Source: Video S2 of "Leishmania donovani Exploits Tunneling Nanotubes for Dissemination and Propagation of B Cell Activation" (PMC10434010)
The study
The authors purify naive splenic B cells from mice, expose them in culture to Leishmania donovani, a protozoan parasite, and examine how cells and parasites interact and how B cells respond.

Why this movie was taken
It is one of a set comparing parasite forms and species. Live B cells are filmed with axenically cultured L. donovani promastigotes (strain LV9; the elongated, flagellated, motile form). By file order these are promastigotes not pre-coated with mouse serum; a serum-coated version is a separate movie. Single grayscale panel that looks like transmitted light, with no fluorescent marker visible. A thin red arrow is drawn at the right in the first and last frames; its meaning is not stated. 75 frames; frame interval, total duration, time since parasites were added and scale are not given.

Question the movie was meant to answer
How do B cells behave in the presence of this parasite form, and do their shape, surface or contacts with one another change over time?

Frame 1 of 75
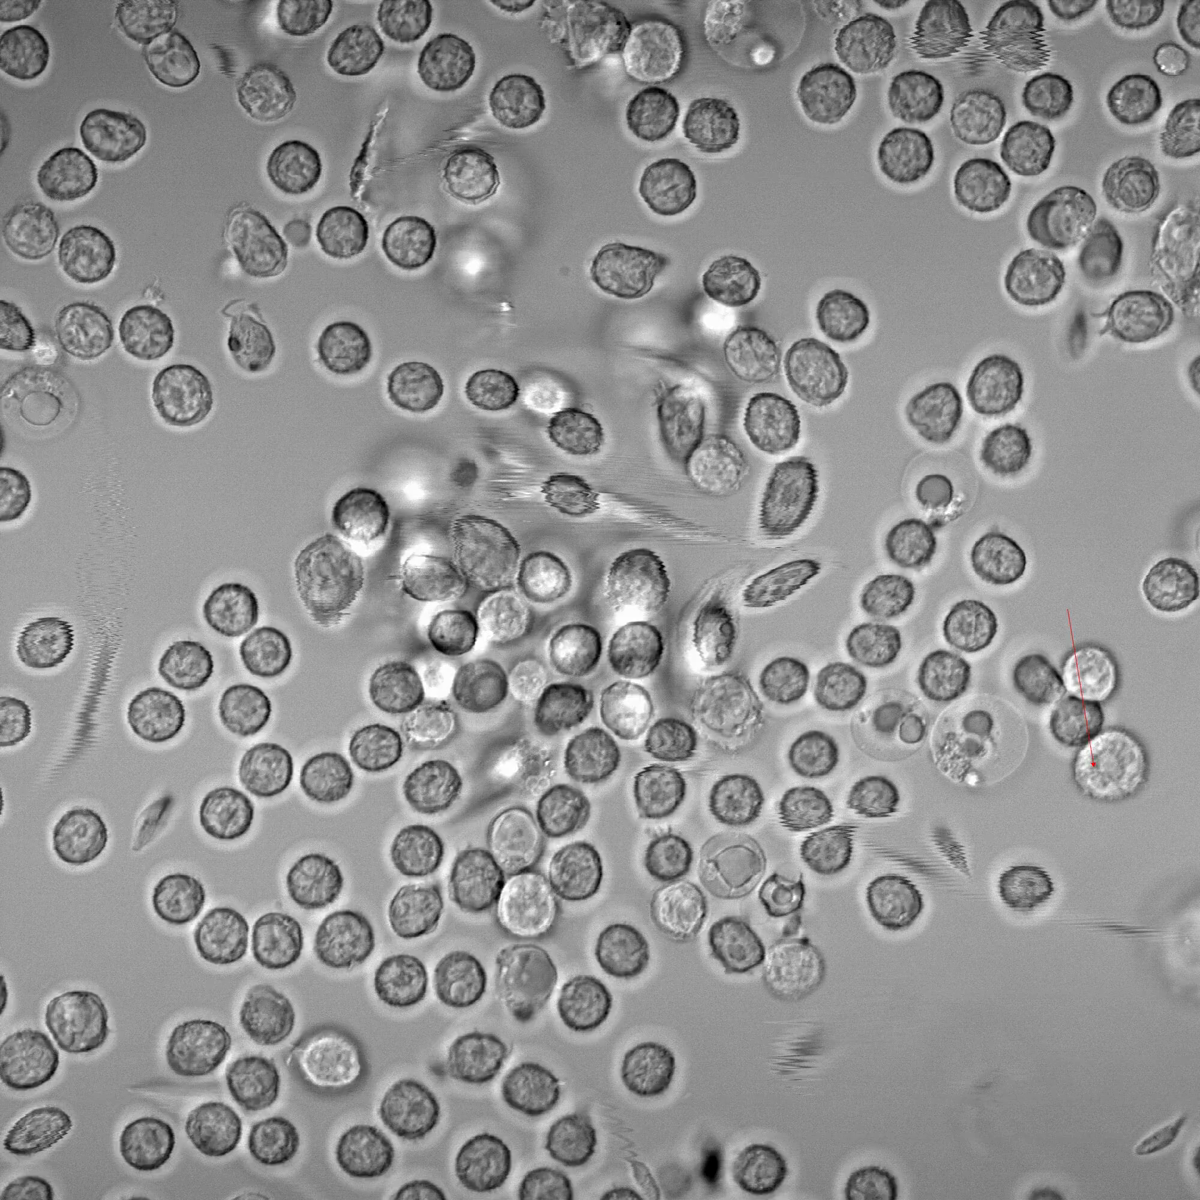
Naive splenic B cells are small, resting lymphocytes, mostly nucleus with a thin rim of cytoplasm. They are non-adherent and survey their surroundings through surface antigen receptors, complement receptors and innate sensors. Here they share the medium with Leishmania promastigotes, slender cells that swim flagellum-first and carry a dense glycoconjugate coat. The experiment asks whether meeting these parasites, apparently without serum coating, changes B-cell shape, surface or mutual contacts.

Most B cells still look resting: round, fairly smooth and similar in size, lying singly or in loose chains and rafts. Near the centre they are packed more closely and at several heights, with smeared flagellum-like streaks running among them. Promastigotes are probably beating there, so this may be a parasite-associated cluster, although simple settling could also crowd cells. Spindle-shaped parasites also lie elsewhere among the B cells. Several B cells have serrated or stretched outlines, which suggests they were jostled during a line-by-line scan, so their elongation is not yet evidence of a shape response.

A few cells are swollen and clear around compact, rounded remnants, consistent with lysis, and some larger, granular cells may be activated, dying or non-B cells. Because exposure time is unknown, this is not necessarily a pre-contact baseline.

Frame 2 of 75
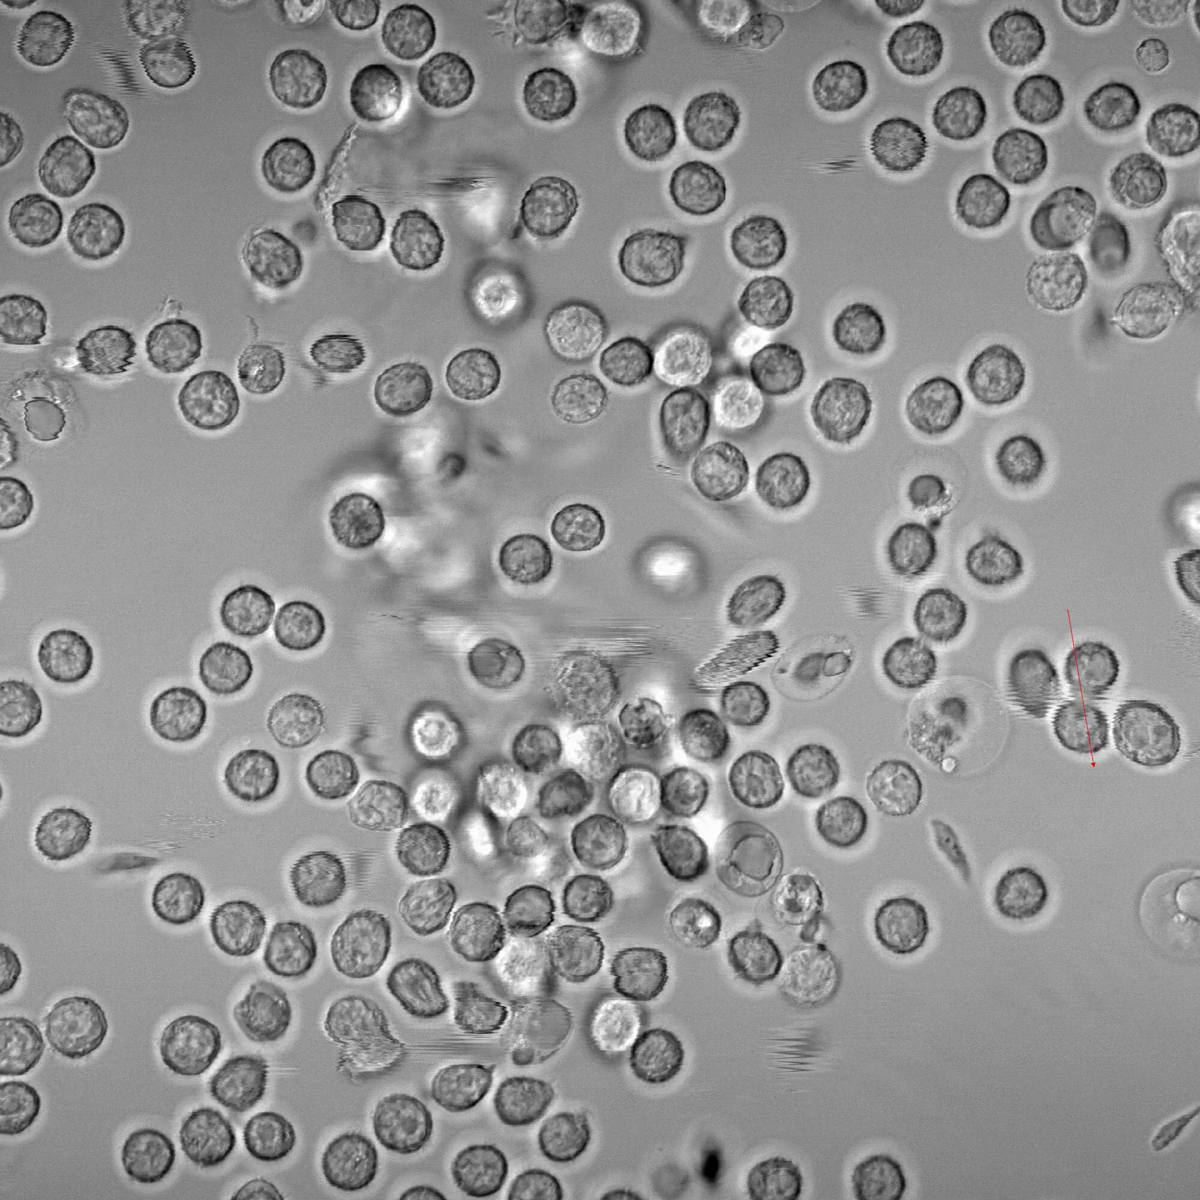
Motile promastigotes are probably stirring the loosely settled B cells rather than provoking a shape response. The movement is local: many outlying B cells keep nearly the same neighbours, while the crowded centre is rearranged so much that individual cells are hard to match. Its upper part has thinned, and the densest group now lies lower. Uneven displacement argues against simple stage drift. Beating flagella can push and drag non-adherent cells, and smears beside the cluster fit that, although B-cell crawling cannot be excluded without the frame interval.

Parasite motility is mixed. The long swimmer at the left has gone, a spindle-shaped cell at the lower right has barely moved, and a blur below the cluster persists in place, as if something were beating there.

Most B cells remain round, and the few stretched outlines are still serrated by scanning. The contacts therefore look loose and changeable, with no clear stable aggregation yet. Swollen, lysed-looking cells were already present, so they do not record new killing.

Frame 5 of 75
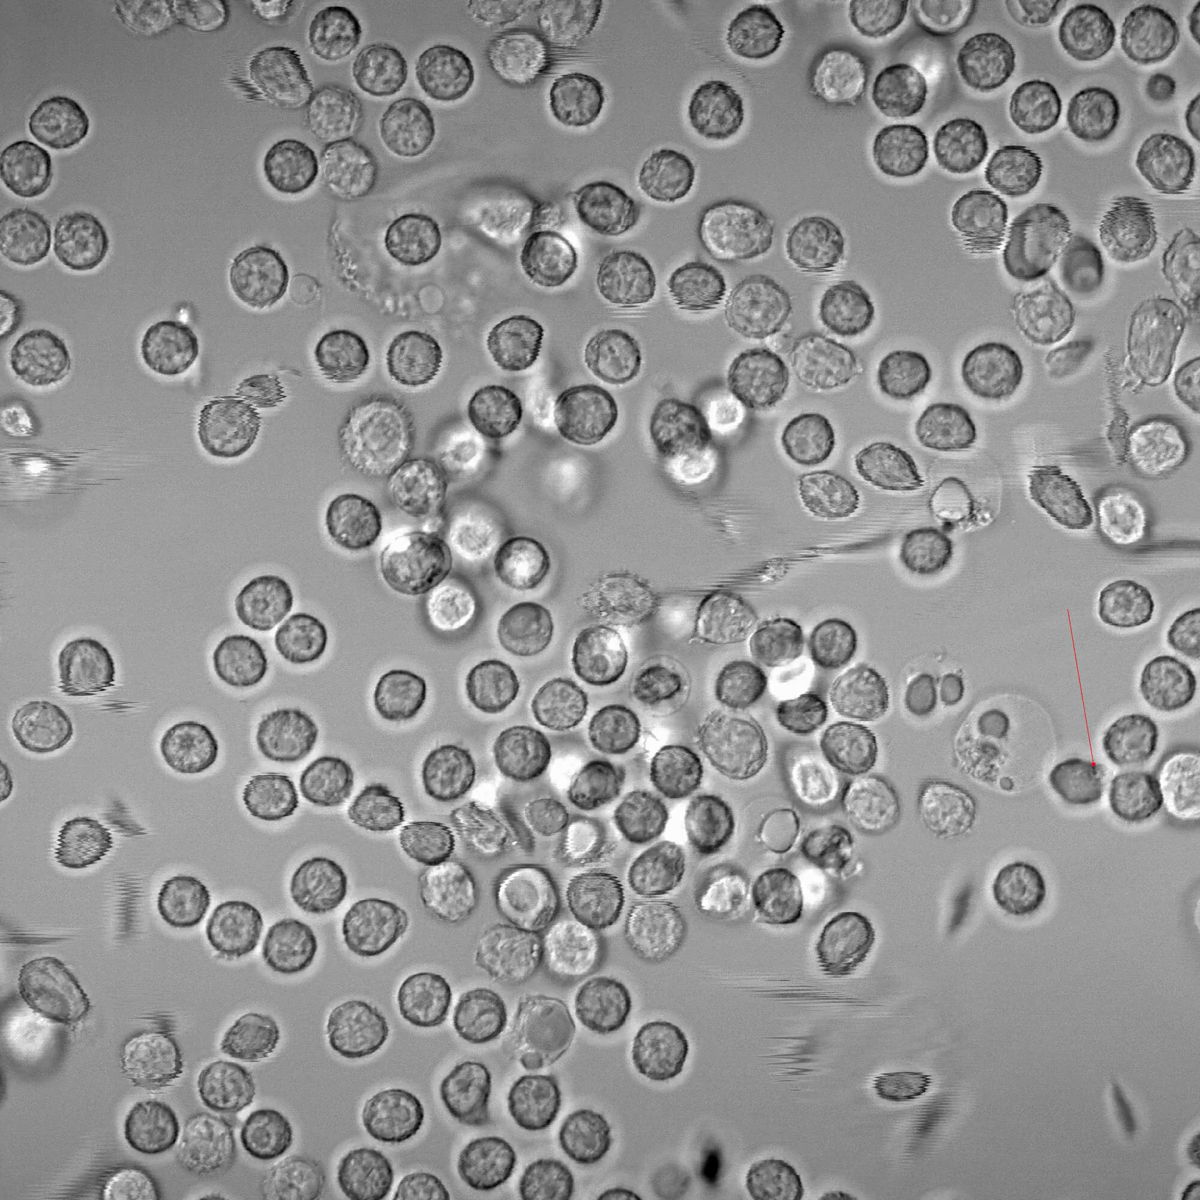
Swimming promastigotes keep remixing the B cells faster than stable contacts form. The blurred material above the main cluster has given way to a small, stacked B-cell group that persists, so the earlier thinning may partly have been cells lifted out of focus rather than dispersed. The main group remains loose, while a B-cell trio beside it hardly moves, again pointing to local stirring.

Long, thin swimmers appear in different places and are gone by the next view, the latest passing the cluster's upper edge. The lower-right spindle only creeps, and the beating smear below the cluster stays put, probably a parasite tethered by its body or flagellum.

Higher up, a flat, granular sheet with a ragged margin and small vacuoles becomes visible among the B cells. It may be a spread, adherent non-B cell or the membranes of a burst one. Within the cluster, a small, dark B-cell-sized body now shows a clear envelope. Its membrane may have ballooned as it died, although cells piled over it could have hidden the envelope before. Most B cells remain round, without a collective shape response.

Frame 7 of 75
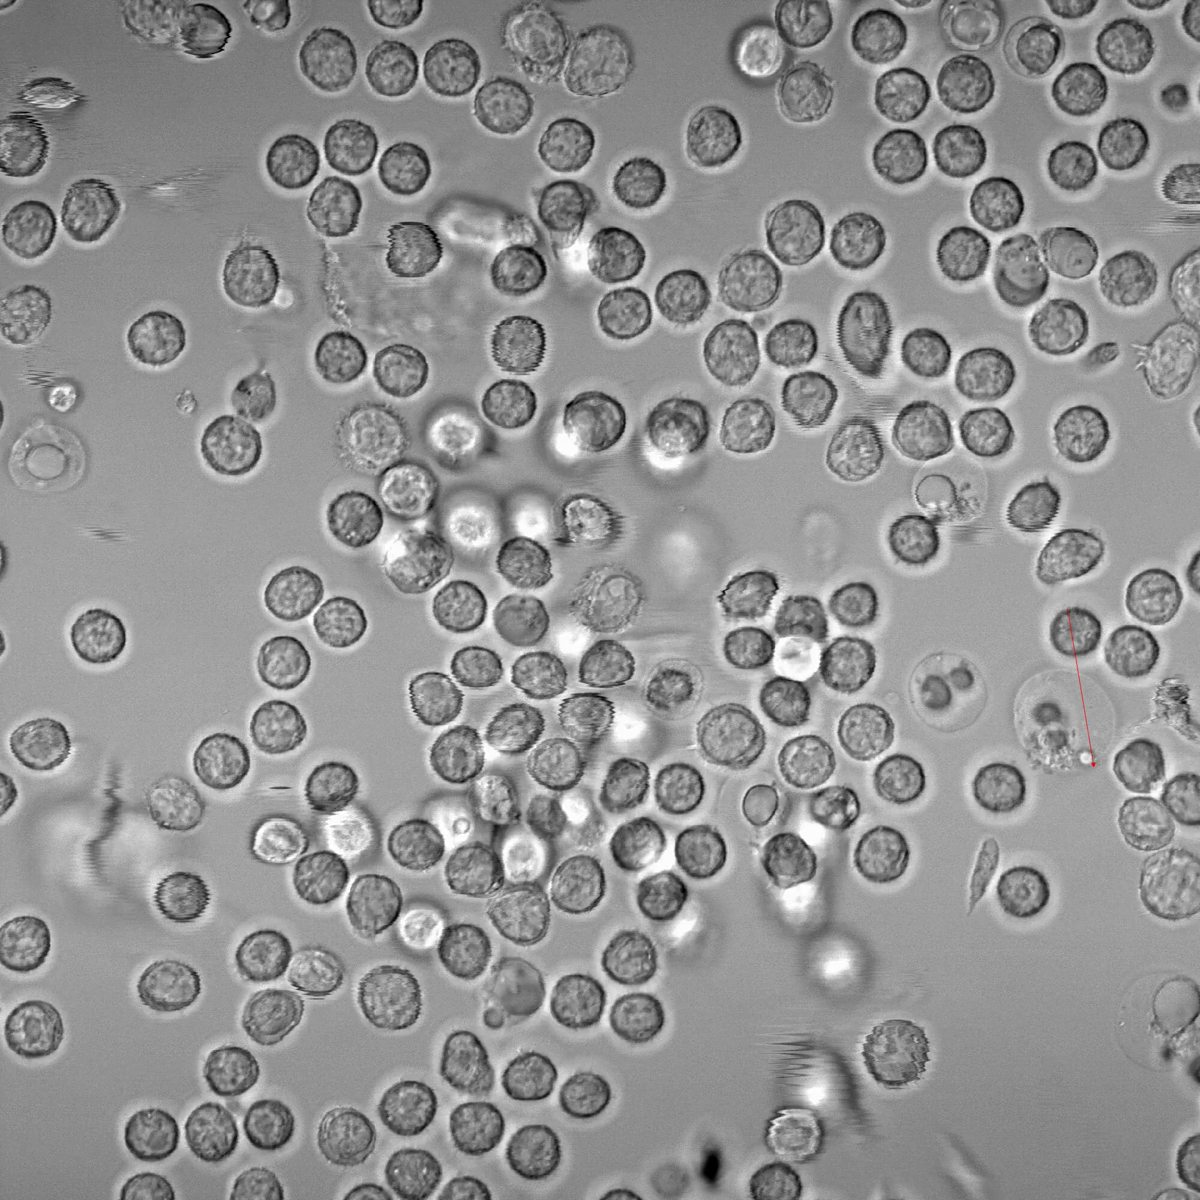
Stirring by the parasites still dominates, but some B-cell contacts outlast it. A small rosette at the cluster's upper right keeps almost the same members around an out-of-focus cell, so those cells may adhere weakly or simply be sheltered from flow. The previously still trio shifts together and loosens slightly. Not far away, a spindle-shaped parasite gives way to a blurred zigzag, probably a body or flagellum beating during the scan.

The lower-right spindle, which has swung close to one round B cell since the start, now touches it. The B cell shows no visible spreading, engulfment or shape change. Repeated close approach is therefore not enough to deform this naive B cell at this resolution. Elsewhere, stretched outlines come and go.

The B-cell-sized body in its clear envelope persists, supporting membrane ballooning during death. Other swollen ghosts appear at the margins, but the left one first showed as an out-of-focus blur and the right one drifted in, so neither documents new killing.

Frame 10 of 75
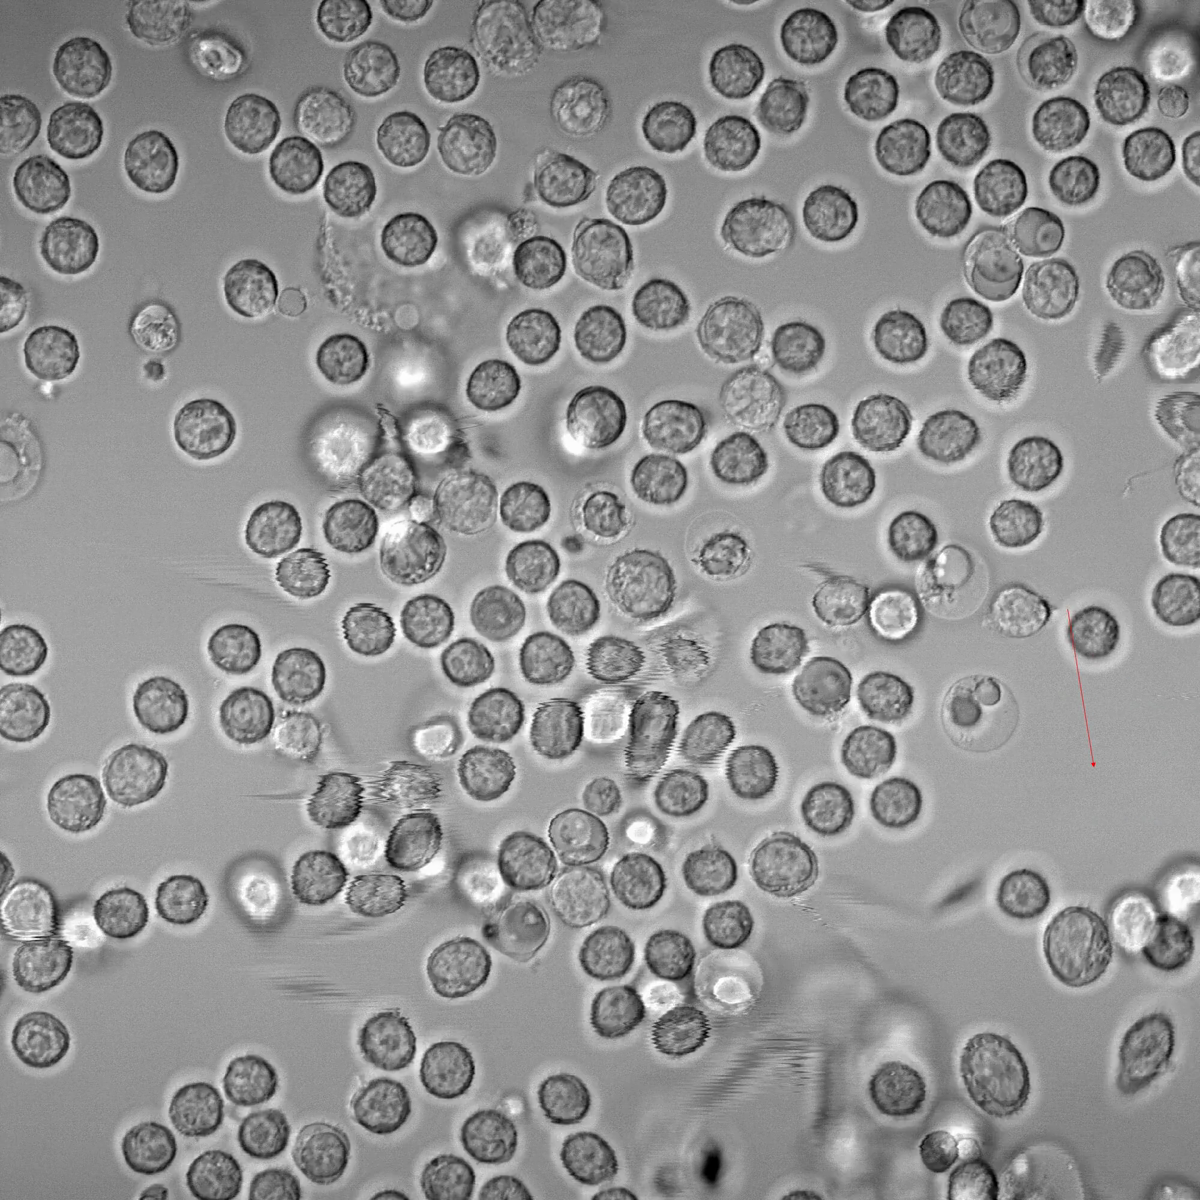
The B cells' contacts are proving mostly transient as parasite movement keeps remixing them. The upper-right rosette gains and loses members and opens into a loose arc, weakening the earlier suggestion of adhesion. The main cluster spreads into a flatter layer with fewer stacked cells. A trio at its lower edge apparently turns and shifts together, so a few weak contacts, or simply shared flow, may keep small groups intact.

Some promastigotes act from fixed positions. The lower-right spindle stays beside the same B cell, wavering and blurring, yet that cell remains round and in place. This extends the earlier finding: even sustained proximity causes no visible deformation. Another spindle near the right margin also keeps its position while changing its apparent tilt, and the beating source below the cluster persists.

A ballooned cell with a compact remnant is probably carried down the cluster's edge. Its envelope does not grow steadily, so this is mainly transport of an already dying cell. Large oval cells at the lower right appear too abruptly to count as activation; they probably drifted in.

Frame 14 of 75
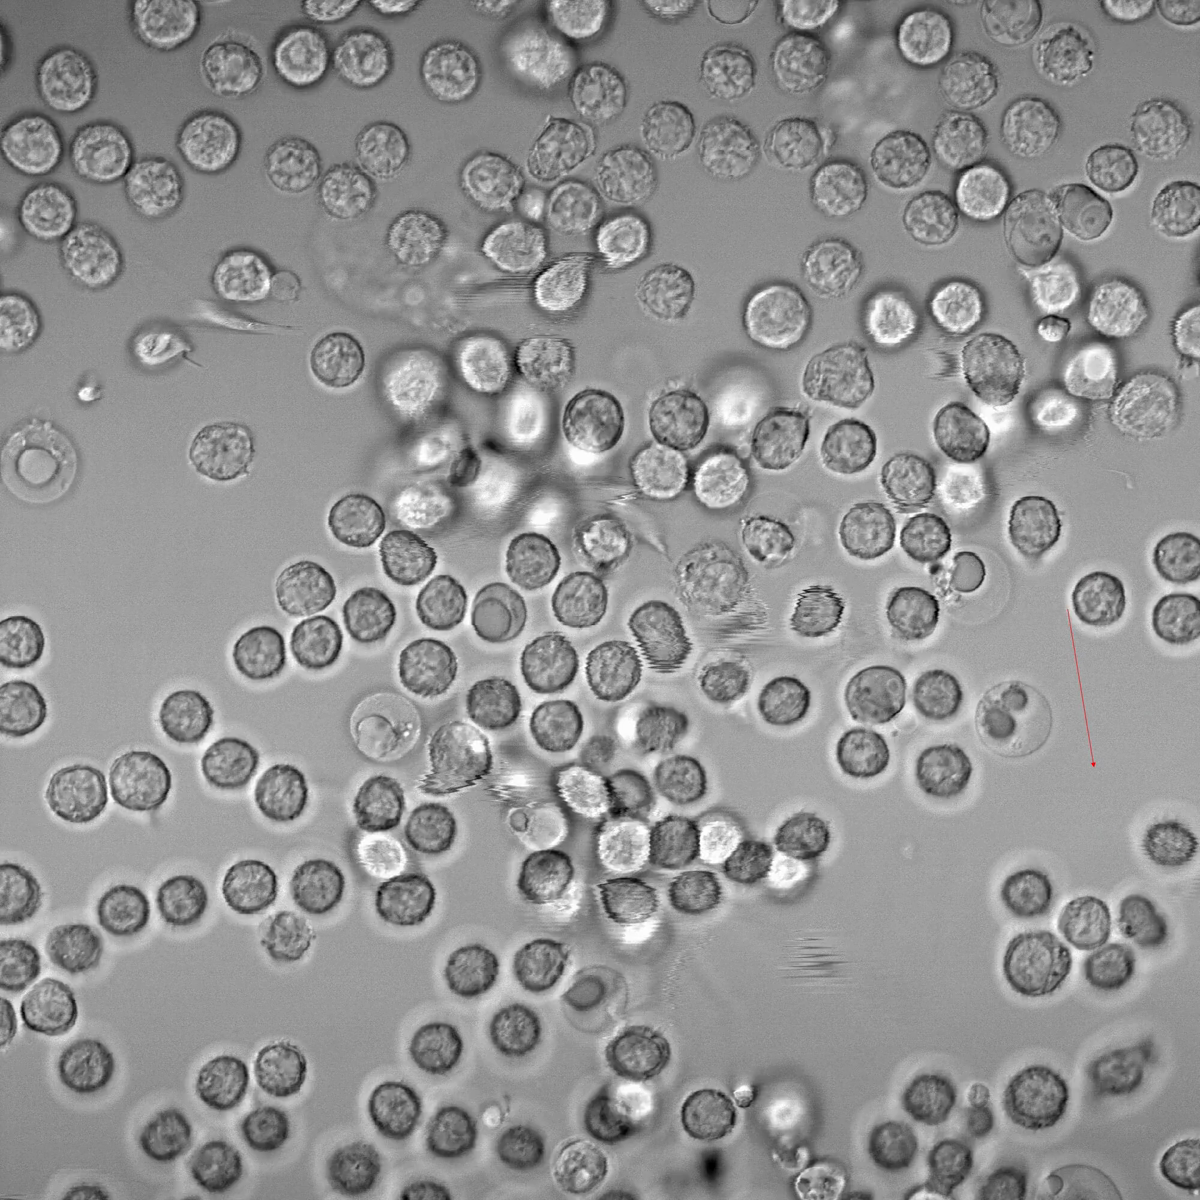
Swimming parasites are reorganising the B cells back into stacks, so the flatter layer was only temporary. Cells first mix across the centre, where a slender promastigote comes and goes, then pile up in two places: a tall stack at the cluster's upper left and a compact, chain-like group lower down. Thin dark streaks within the upper stack suggest that entangled parasites are drawing cells together. B-cell adhesion could help, but membership is still too changeable to show it.

The lower-right spindle has left its B-cell neighbour, which remains round and in place, so their long proximity left no visible lasting deformation. The large oval cells nearby now look rounder, suggesting tumbling or scan stretching rather than sustained polarisation.

A fully ballooned cell arrives at the cluster's left edge and stays without steady swelling, so its death probably began earlier. The paler, brighter cells toward the top reflect a focus change, not activation.

